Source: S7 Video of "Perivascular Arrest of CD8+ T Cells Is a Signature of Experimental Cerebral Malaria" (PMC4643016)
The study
The authors infect C57BL/6 mice with Plasmodium berghei ANKA, which causes experimental cerebral malaria, or P. berghei NK65, a strain that does not. They film T cells in the living, anaesthetised mouse by two-photon microscopy through the thinned skull.

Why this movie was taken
It is a second example from the NK65 infection, to be compared with ANKA. The mouse is an hCD2-DsRed reporter, 7 days after infection with NK65; the site is the meninges. Red: DsRed T cells. Cyan: blood vessels, filled with intravenously injected Qtracker non-targeted quantum dots. The caption does not explain the small yellow-green specks. Single panel; each frame is a maximum intensity projection of a stack (about 283 x 283 x 30 µm, 2 µm Z steps), so depth is flattened. The printed clock runs from 00m 00s to 19m 25s, although the caption gives 17 min. Scale bar 50 µm.

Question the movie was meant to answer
Where are the T cells relative to the blood vessels, and how does each one move, if at all, over time?

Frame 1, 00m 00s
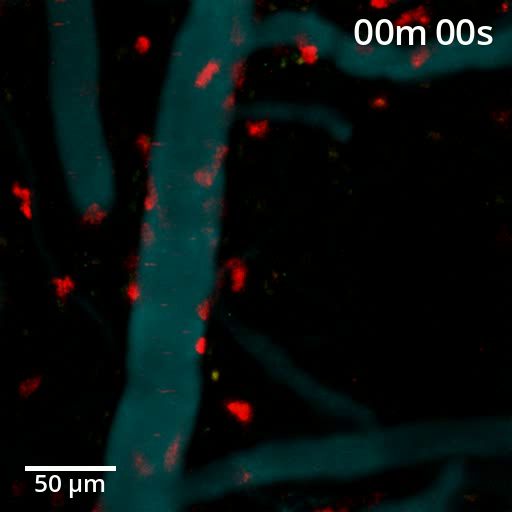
In this mouse, seven days into a *P. berghei* NK65 infection, T cells have already gathered in the meninges, even though this strain does not cause cerebral malaria. The quantum-dot-filled trunk, nearly 40 µm across and joined by narrower branches, is probably a pial venule. In other inflamed tissues, venular endothelium displays chemokines and adhesion molecules such as ICAM-1 and VCAM-1. T cells roll, arrest and crawl on it, and some cross into the perivascular space and surrounding tissue.

DsRed T cells occupy several positions here: some line the trunk's edges, some overlie it, and others lie tens of micrometres from any large vessel, so probably outside the blood. Because depth is flattened, cells over or beside the trunk could be inside the lumen, against its wall or just outside it. The thin dashes across the lumen are probably DsRed cells carried past so fast that the scan catches each in only a line or so, which suggests the blood is flowing.

Some T cells are compact and others elongated or irregular, which hints at crawling, but one frame cannot show movement. The time series will test whether each cell crawls, stays attached or is swept away, for comparison with ANKA; arrest could reflect adhesion or antigen recognition.

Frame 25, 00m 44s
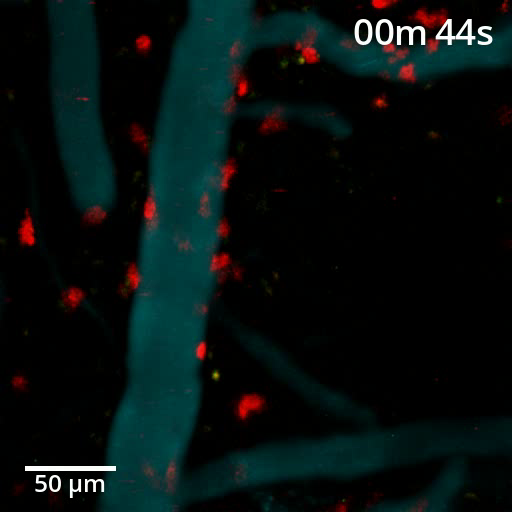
Within 44 s these T cells already show a mix of behaviours rather than uniform arrest. Several cells outside the large vessels are crawling: one beside the thin capillary advances steadily, about 16 µm, and contracts from a ragged, elongated shape to a compact teardrop, and others shift 6–10 µm. Such speed and reshaping probably reflect actin-driven amoeboid migration. Other cells hardly move, both at the trunk wall and away from vessels, perhaps held by adhesion or contact with another cell.

Over the trunk, two faint cells move 12–15 µm the same way along it, which fits crawling on the endothelium, though the flattened depth leaves their side of the wall uncertain. Another overlying cell keeps its place for 29 s and is gone by 44 s, so it probably detached into the blood. A string of spots along the upper branch at 14 s is probably one rolling cell caught at successive depths. Fleeting dashes that change position support continuing flow.

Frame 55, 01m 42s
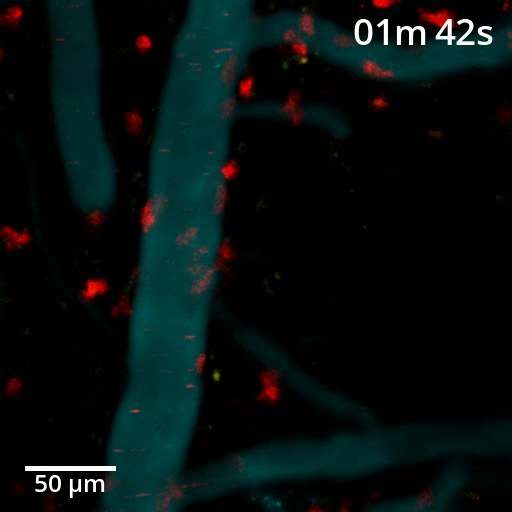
The T cells keep sorting into crawlers and holders. The upper of the two faint cells over the trunk goes on about 20 µm, slanting along and across the lumen, while the lower one shifts less than 10 µm. A cell from the trunk's right wall slides about 14 µm onto the trunk beside them, stretching and dimming, so some cells reach an overlying position from the wall. A cell over the upper branch advances about 16 µm in small, even steps toward the trunk. Travel this slow fits integrin-dependent crawling on endothelium better than rolling or free flow, although cells just outside the wall could look alike. Blood is still moving: dashes recur, and long slanted streaks along the lower branch are probably fast-moving cells caught line after line.

Away from the large vessels, the cell beside the capillary and the one near the lower branch each cover 12–17 µm, the latter stretching and branching as it goes, as in amoeboid migration. A cell on the trunk's left edge elongates and shifts most of its body about 17 µm down and slightly off the wall, probably perivascular crawling; no crossing is resolved. Meanwhile, a round cell away from the trunk and several others barely move, so arrest is local, not general.

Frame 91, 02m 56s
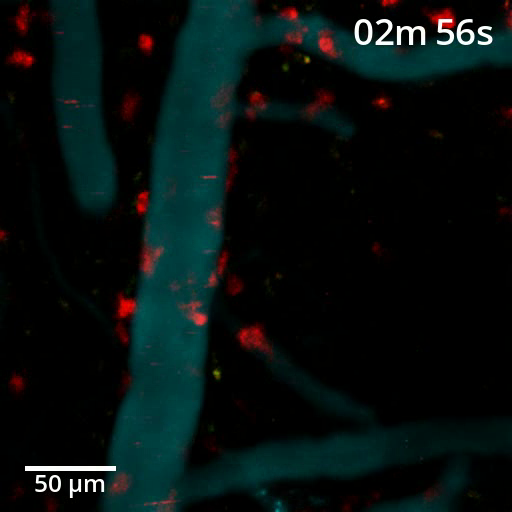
Exchange between tissue and vessel wall is now visible: an extravascular T cell crawls about 20 µm over the 74 s and ends up touching the trunk's left edge. The cell by the lower side branch covers nearly 30 µm, climbing onto that vessel while rounding up. Both fit amoeboid migration at roughly 15–25 µm/min, probably with vessel walls serving as tracks, though neither is seen entering the blood.

Along the vessels, the upper-branch cell advances steadily another 30 µm toward the trunk, and the cell that had slid on from the right wall creeps about 20 µm down the trunk. The upper faint cell instead crosses to the left margin, so these cells are not simply being pushed downstream. There it meets T-cell material sliding down the wall. That material had looked like part of one wall cell, but by about 2m 28s it draws apart from a compact body that stays just off the wall, so two overlapping cells are likely. The round cell away from the trunk still holds its place, and passing dashes indicate continuing flow.

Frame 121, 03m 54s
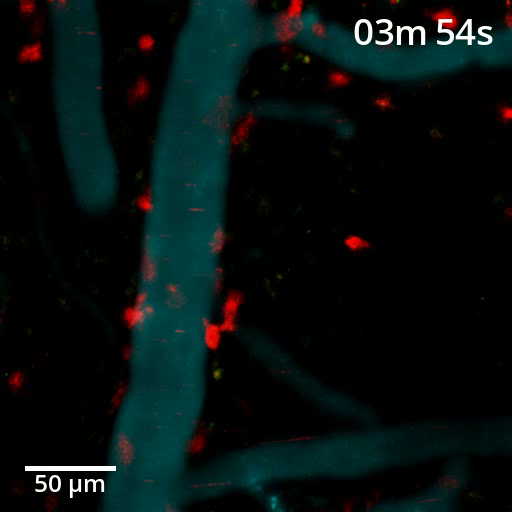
T cells are converging and meeting beside the vessel wall. A bright cell overlying the trunk moves about 12 µm to its right edge, its tail trailing back over the vessel. The side-branch cell keeps coming toward the trunk, and the two touch at about 3m 40s before stretching. A dimmer cell nearby may have joined the contact. The bright cell ends just outside the trunk, which could be extravasation, but crawling around the outer wall fits equally well because no wall crossing is resolved.

Faint cells over the trunk creep in opposite directions: one on the right side descends about 14 µm, while one near the lower branch climbs about 19 µm. Flow cannot carry both, so this strengthens the case for active crawling. Elsewhere, a cell leaves the short capillary for the upper branch, about 15 µm away, and an extravascular cell brightens as it moves 11 µm, probably rising into the imaged depth. The round cell away from the trunk and one left-wall cell remain in place.

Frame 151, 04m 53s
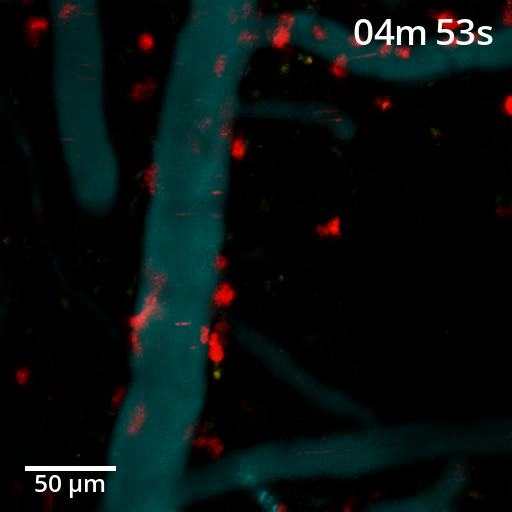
The contact at the trunk's right edge proves brief. The two bright T cells have separated by 4m 08s, ending within half a minute of touching; one rounds up and crawls about 8 µm away along the wall, while the other stretches. A dim third cell lies between them. This looks more like a passing encounter than a stable, antigen-driven synapse, though neither cell's specificity is known. A faint body still overlaps the edge there, so extravasation remains unresolved.

On the opposite side, a faint cell overlying the trunk elongates and crosses about 15 µm, across the vessel axis, to join material along the left wall. Higher up, a cell on the left wall now creeps about 14 µm upward, so its holding was temporary, while the cell low on the trunk climbs another 18 µm. An extravascular cell advances 17 µm toward the trunk, reshaping as it goes. The round cell stays put. Streaks along the short capillary probably mark T cells in flow, so even this small vessel is perfused.

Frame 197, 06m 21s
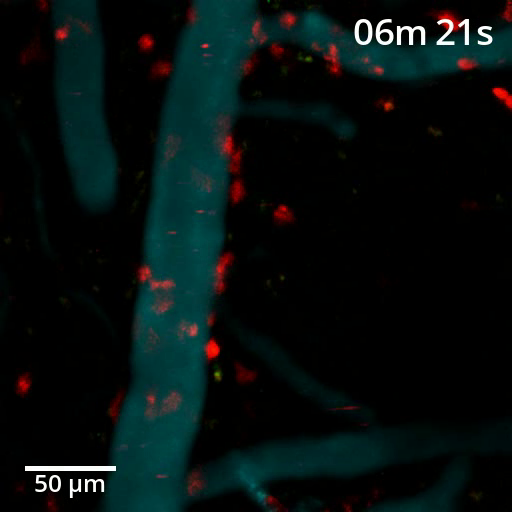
The T cells keep patrolling the vessel wall, and encounters at it keep breaking up. At the right-edge contact, the bright cell rounds up and stays at the wall, while a dimmer one, probably the third cell noted earlier, emerges beside it and crawls about 23 µm into the surrounding tissue within a minute. On the left, the joined material gathers over the trunk, then splits into at least two bodies, one back at the wall.

A left-wall cell slides onto the trunk and climbs about 20 µm, fading as it goes, while a faint neighbour descends. Such fading could mean moving beneath the blood-filled trunk, which would dim its signal, so faint "overlying" cells need not be luminal.

High on the right wall, a cell crawls down about 23 µm and another takes its place. An extravascular cell keeps heading toward the trunk, covering 26 µm (about 18 µm/min), while the upper round cell still holds. Recurring dashes indicate continued flow.

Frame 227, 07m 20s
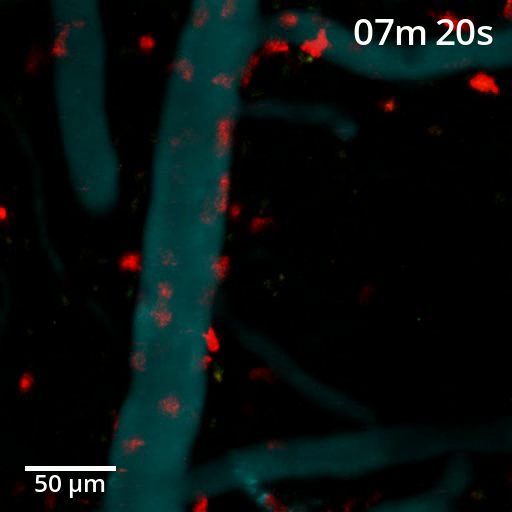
The T cells show that a place over the trunk need not mean a place inside it. High on the left, a cell clearly outside the vessel crawls about 12 µm onto the trunk and dims. At the right-edge meeting site, another over the trunk moves about 13 µm to the margin and brightens. Passage beneath and out from under the blood would explain both, though luminal entry and exit are not excluded.

Cells also leave the wall: a left-edge cell breaks from its neighbour and moves about 10 µm outward, mostly in the last half minute. Low on the trunk, one cell descends about 24 µm while its neighbour stays put, so local adhesion or each cell's own motility probably sets the pace.

In the tissue, a T cell near the upper branch rounds up at the front and drags a thin tail, probably a uropod, over about 13 µm; another continues toward the trunk. A brief spotted trail along the upper branch's wall probably marks rolling. The upper round cell still holds.

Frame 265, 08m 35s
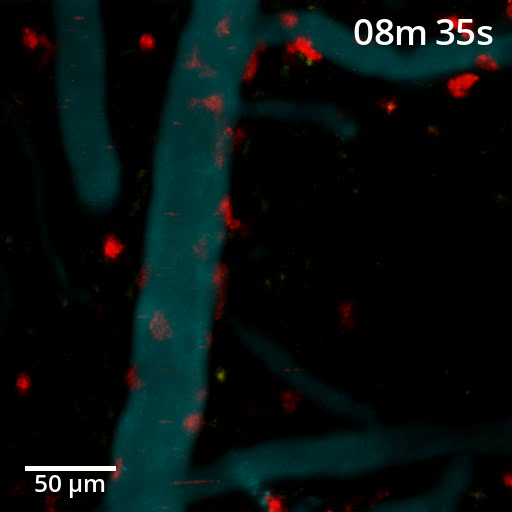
T cells keep moving between vessel wall and tissue, by crawling rather than with the blood. The left-edge cell that had broken from its neighbour advances another 13 µm into tissue, confirming a sustained departure. At the separate upper-left vessel, a cell overlapping its margin moves off by about 16 µm. Neither shows whether it ever crossed the endothelium.

Low on the trunk, two neighbours diverge to opposite edges over about 15 µm each; one stretches on the way, then becomes compact. Higher up, one cell climbs about 18 µm while another descends a similar distance and fades. Streaks in two branches show rapid flow continuing, so these opposing paths imply active motility.

Mid-trunk, two cells become one broad, faint body, probably by overlapping or closely touching, and then move little. The bright cell at the right-edge meeting site dims and thins along the wall, perhaps slipping beneath the vessel. The upper round cell still holds, so T-cell motility remains mixed.

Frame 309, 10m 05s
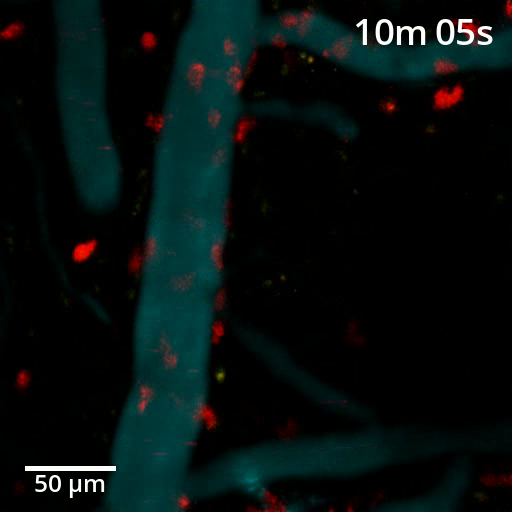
The T cells mostly keep crawling, and edge crossings now run both ways, each with the same brightness change. Near the upper branch, a bright cell in the tissue moves about 19 µm onto the vessel and dims. Conversely, one over the upper trunk travels about 12 µm past its left margin in the last half minute and brightens; another, low on the right, also brightens as it emerges. Passage beneath the blood remains the simplest explanation, though transendothelial migration is not excluded.

Over the trunk, a faint cell crosses diagonally about 22 µm in 90 s. The broad mid-trunk body, nearly still before, creeps down about 17 µm behind a trailing tail, so its pause was temporary. At the left wall, one apparent cell climbs and resolves into two, one over the vessel and one outside, probably overlapping neighbours separating.

The departed left-side cell continues about 16 µm farther into tissue, putting out lobes before elongating, as expected of amoeboid migration. The upper round cell and a second at lower left hold in place.

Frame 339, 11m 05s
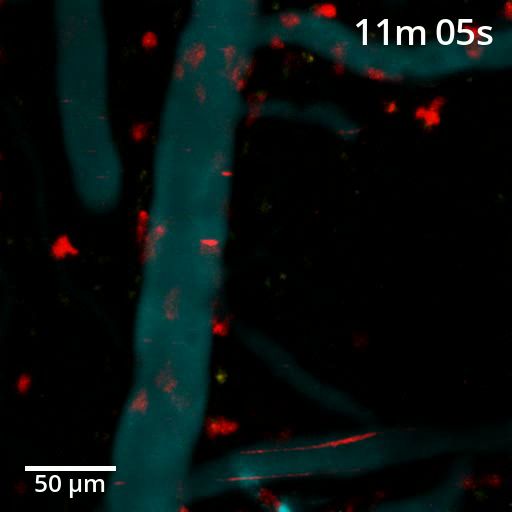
T cells that recently reached the trunk's edge now leave it, showing that the wall is a stop on their route. The upper-left and lower-right cells that had just emerged each crawl about 10 µm farther into tissue, the latter stretching away from the vessel. Conversely, a right-wall cell moves about 13 µm onto the short capillary and dims.

Cells over the trunk still travel both ways: two near the top climb 11–14 µm, while two lower bodies descend about 15 µm at an even pace. That again argues for self-propelled crawling over drift with flow. On the left wall, a cell outside the vessel climbs about 20 µm, lengthening beside its neighbour.

Beside the lower branch, an elongated T cell lies along what looks like a narrow side vessel, and concentrated quantum-dot signal appears directly behind it by 11m 05s. The cell may be plugging a narrow lumen and holding plasma tracer back, though leakage or uptake would look similar. In the tissue, two bright cells advance 12–14 µm while changing lobes, probably through actin-driven protrusion. Long streaks in the lower branch probably record fast-flowing cells. The upper round cell and the lower-left cell still hold.

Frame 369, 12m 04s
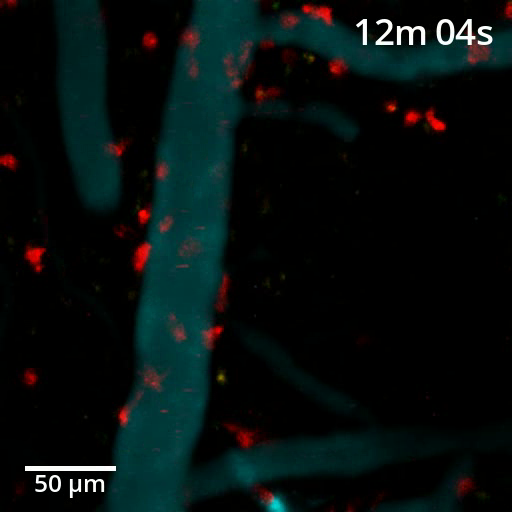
The trunk's endothelium now appears to be recruiting a T cell from the blood. At 11m 20s a faint, spotted trail runs down the left wall, and by 11m 34s a new cell sits at its lower end and then creeps only about 7 µm. This fits selectin-type rolling giving way to integrin-mediated arrest, though the link is inferred. A column of spots mid-trunk at 11m 49s, gone 15 s later, is probably another cell that rolled on.

Low on the left wall, a cell's front brightens beyond the edge while its tail, still over the blood, stays dim. That supports dimming by overlying blood, though it could also be mid-transmigration.

In the tissue, the cell that left the trunk covers 16 µm to reach the separate upper-left vessel. The large lobed cell resolves into two, so I probably earlier mistook touching neighbours for one cell; division this fast is unlikely. The upper round cell still holds.

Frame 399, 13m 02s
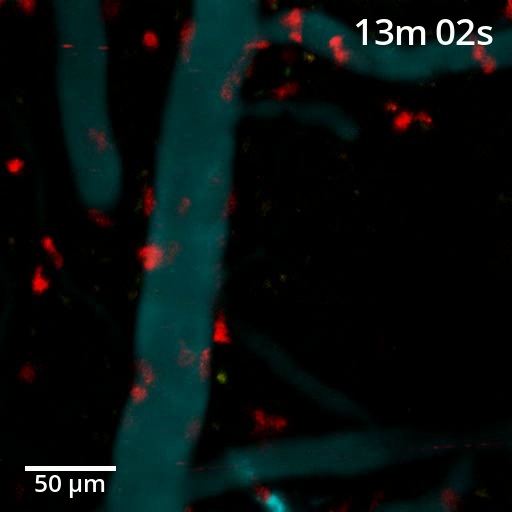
A T cell has probably arrived through a capillary and slowed there. By 12m 18s a new, sausage-shaped cell about 25 µm long, with a faint trail behind it, lies along a barely filled microvessel in the left-hand tissue. It then shortens and advances about 15 µm in 45 s. This fits rapid transport in blood followed by squeezing or adhesion in a lumen little wider than the cell, although it could lie alongside the vessel.

At larger vessels, T cells keep crawling onto the wall. Two on the upper branch and one on the separate upper-left vessel shift 10–15 µm onto them, the last dimming. On the trunk's right edge, one moves over the vessel and dims while its neighbour descends about 20 µm outside and stays bright. The low left-wall cell retracts its bright front by about 15 µm, so the possible transmigration raised earlier was not completed. The upper round cell still holds.

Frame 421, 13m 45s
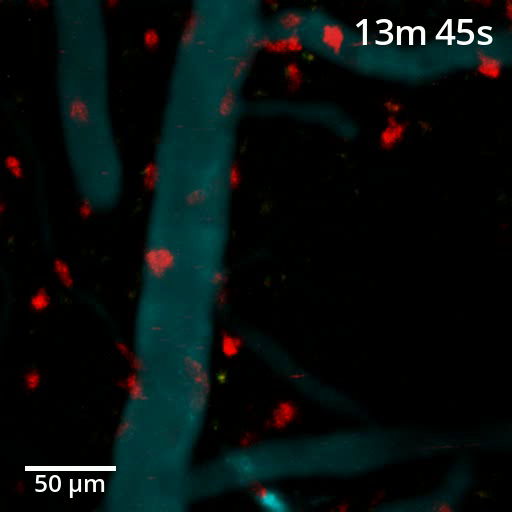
Endothelial rolling and self-propelled crawling operate side by side on the trunk. At 13m 16s a chain of closely spaced spots spans about 45 µm of the left wall, then is gone 15 s later. If it is one cell caught at successive depths, it moved at 3 µm/s or more, at least tenfold faster than the crawlers. In inflamed superficial brain vessels, T cells roll at about 5–6 µm/s and, in the spinal cord, crawl at about 12 µm/min (PMC5387098). This fits selectin-type rolling without clear arrest, in contrast to the apparent arrest there earlier.

The bright left-wall cell meanwhile rounds up over the trunk, possibly drawing in its faint extension or overlapping a neighbour. Lower down, a faint cell moves about 13 µm outward past the wall and brightens, where the microvessel seems to meet the trunk; again, this could be emergence from beneath.

The T cell along that microvessel keeps creeping, about 13 µm in 43 s, much slower than flow, so squeezing, adhesion or crawling outside all remain possible. Across the trunk, a cell stretches, leaves the edge by about 10 µm and rounds up. The upper round cell still holds.

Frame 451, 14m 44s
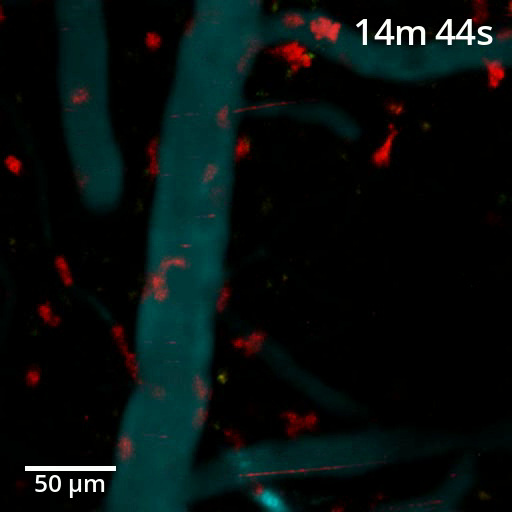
The left-wall T cell trades its rounded shape for a strongly spread one: within 30 s it has one arm about 14 µm long across the trunk, and over the minute its bulk slides about 15 µm down the wall. This suits competing actin-driven protrusions on an adhesive surface, though two overlapping cells pulling apart would look similar. Farther up the trunk, a column of spots over about 40 µm appears at 14m 15s and is gone by 14m 29s, again probably a roller that did not arrest.

Where the upper branch leaves the trunk, T cells draw together: a cell from the tissue joins others at the wall by 14m 29s, and they stay in contact beside a yellow-green speck. Local chemokine or a phagocyte could hold them there, but neither is labelled.

The microvessel cell has stopped, so its creeping was intermittent. Where that vessel meets the trunk, T-cell material extends about 12 µm back along it, away from the trunk, probably using it as a track. Elsewhere, the cell at the upper-left vessel's tip moves 15 µm onto it and dims, and a right-wall cell climbs 16 µm. Long streaks mark fast flow in two branches, and the upper round cell still holds.

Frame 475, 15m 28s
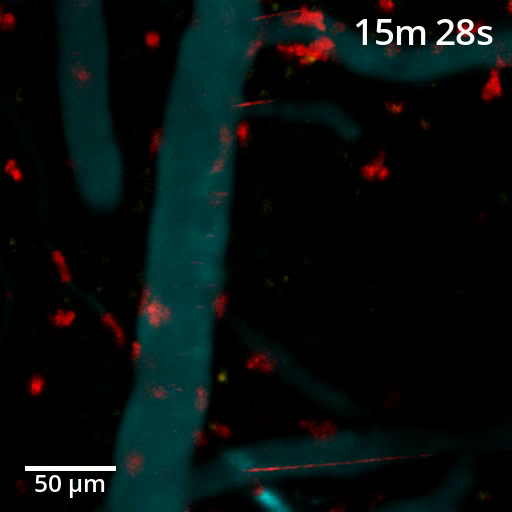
The left-wall T cell resolves its spread shape in favour of one direction. The arm it had sent across the trunk swings into line behind the body by 15m 00s and shortens into it, while the bulk slides about 15 µm farther down and compacts by 15m 28s. This fits actomyosin retraction of a losing protrusion, and favours one cell over two pulling apart, although fainter material remains at the wall.

At the microvessel junction, the elongated T-cell material resolves into two: one cell stays at the trunk and the other creeps about 8 µm away along the microvessel, while the cell farther along remains stalled.

In the tissue, the tailed cell near the short capillary draws in its tail over about 12 µm and becomes lobed. Another moves about 11 µm onto the lower branch and dims. On the trunk's right side, one cell outside climbs as one overlying descends, despite fast streaks in three branches. The upper round cell still holds.

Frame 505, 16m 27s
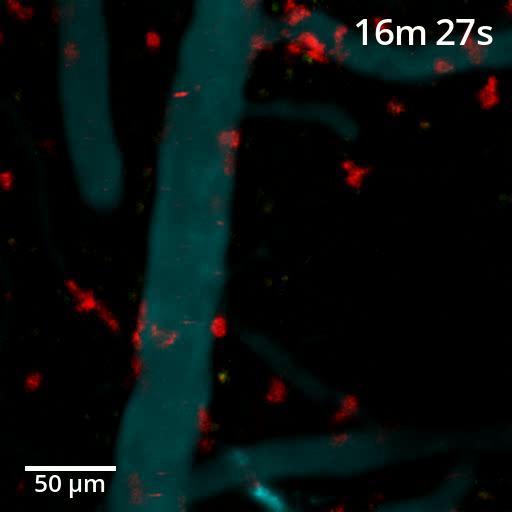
T cells converge on the microvessel to the left. A lobed cell in the tissue creeps only about 5 µm until 15m 58s, then stretches and moves about 15 µm onto the vessel, probably using its wall as a guide. Between 16m 13s and 16m 27s the stalled cell leaves its position; all three now form one line. It may have slid about 15 µm to meet the others, which would suit release within a narrow lumen, or been swept away.

At 15m 43s three compact spots, about 26 µm apart, line the trunk's right wall, then vanish. They are probably one roller moving at 4 µm/s or more, and some 25 µm/s if each spot is one optical slice, faster than the earlier closely beaded chain. A trail in the upper branch is followed by a new cell, perhaps slowing.

The left-wall cell descends another 14 µm and dims, while separate material lengthens along the wall. A high right-edge cell moves onto the trunk yet stays bright, so it probably lies above the blood. The cell that reached the lower branch stretches and seems to resolve into two: a brighter body that moves about 20 µm off it, toward the thin side branch, and a dim one that stays over it. The upper round cell still holds.

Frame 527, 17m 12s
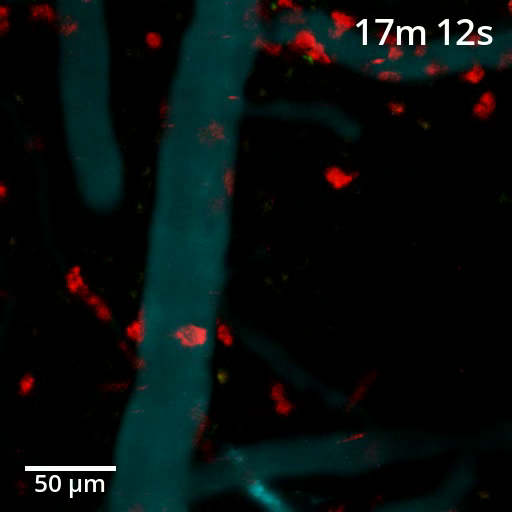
A T cell on the trunk crawls across the vessel rather than along it. The body that had descended from the left wall and dimmed moves about 15 µm toward the opposite side in 45 s, with a thin tail behind a broadening front, and brightens while still overlying the blood. It has probably moved around the vessel onto the side nearer the objective, inside or outside the endothelium; lateral travel like this is active, not flow-driven. Conversely, the high right-edge cell moves another 9 µm inward and dims, weakening my earlier inference that it lay above the blood.

Along the microvessel, two T cells move away from the trunk in file, the leader by about 12 µm and the follower by 8 µm, so this path carries traffic out as well as in. In the tissue, another T cell rounds up at the front, trails a tail and advances 9 µm toward the trunk.

More T cells now line or overlie the upper branch, perhaps newly slowed from the blood, though some may be passing. The upper round cell still holds.

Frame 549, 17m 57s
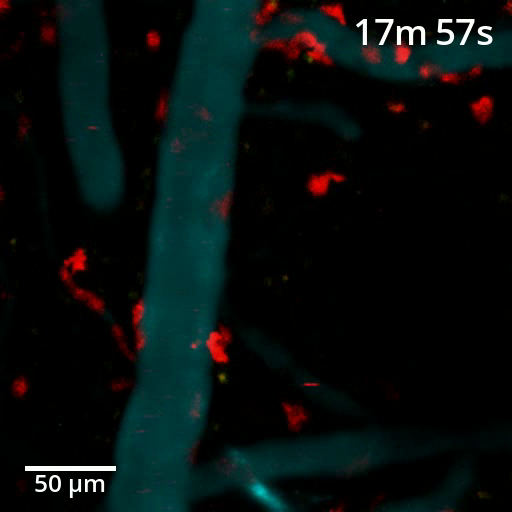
The T cell crossing the trunk completes its traverse and meets a neighbour at the right wall. With its broad front leading and tail shortening, it reaches the edge within 30 s, then rests mostly outside it, about 15 µm on and bright throughout. In other tissues, transendothelial migration usually takes minutes, so this exit without a clear pause favours crawling over the vessel's outer surface. Luminal crawling with exit is not excluded. The spot left over the trunk could be trailing tail or a passing cell.

At the microvessel, the leading cell bends off the visible vessel into a hook, suggesting that this one, at least, was outside a narrow lumen. Its follower stretches up behind until the two seem to touch, while a third cell creeps about 8 µm up from the trunk, as if along a shared track.

A left-wall cell lengthens along the trunk, perhaps two cells overlapping. In the tissue, one cell advances about 10 µm toward the trunk as another moves 13 µm away. The upper round cell still holds, and dashes show blood still flowing.

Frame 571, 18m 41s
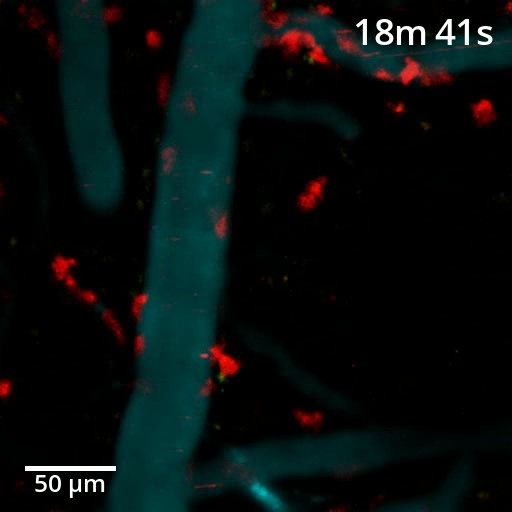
T cells continue leaving the trunk while others move onto it. The cell that had completed its traverse now spreads a broad front about 8 µm into tissue, its narrow rear still at the right wall. On the opposite side, a dim cell moves about 13 µm onto the trunk and fades, again fitting passage beneath the blood. Low on the right, a faint cell climbs about 12 µm to the margin as another higher up descends about 11 µm, so opposed crawling persists.

At 18m 12s, a smear and spots along the right wall, gone 15 s later, are probably a roller that did not arrest.

Along the microvessel, the leading cell draws its hook into a compact, lobed body, probably by actomyosin contraction, while the third cell creeps another 8 µm or so from the trunk. The lengthened left-wall material resolves into two bodies, favouring overlapping neighbours. In the upper branch, one cell shifts about 10 µm to the wall beside others, despite fast-flow streaks. The upper round cell still holds.

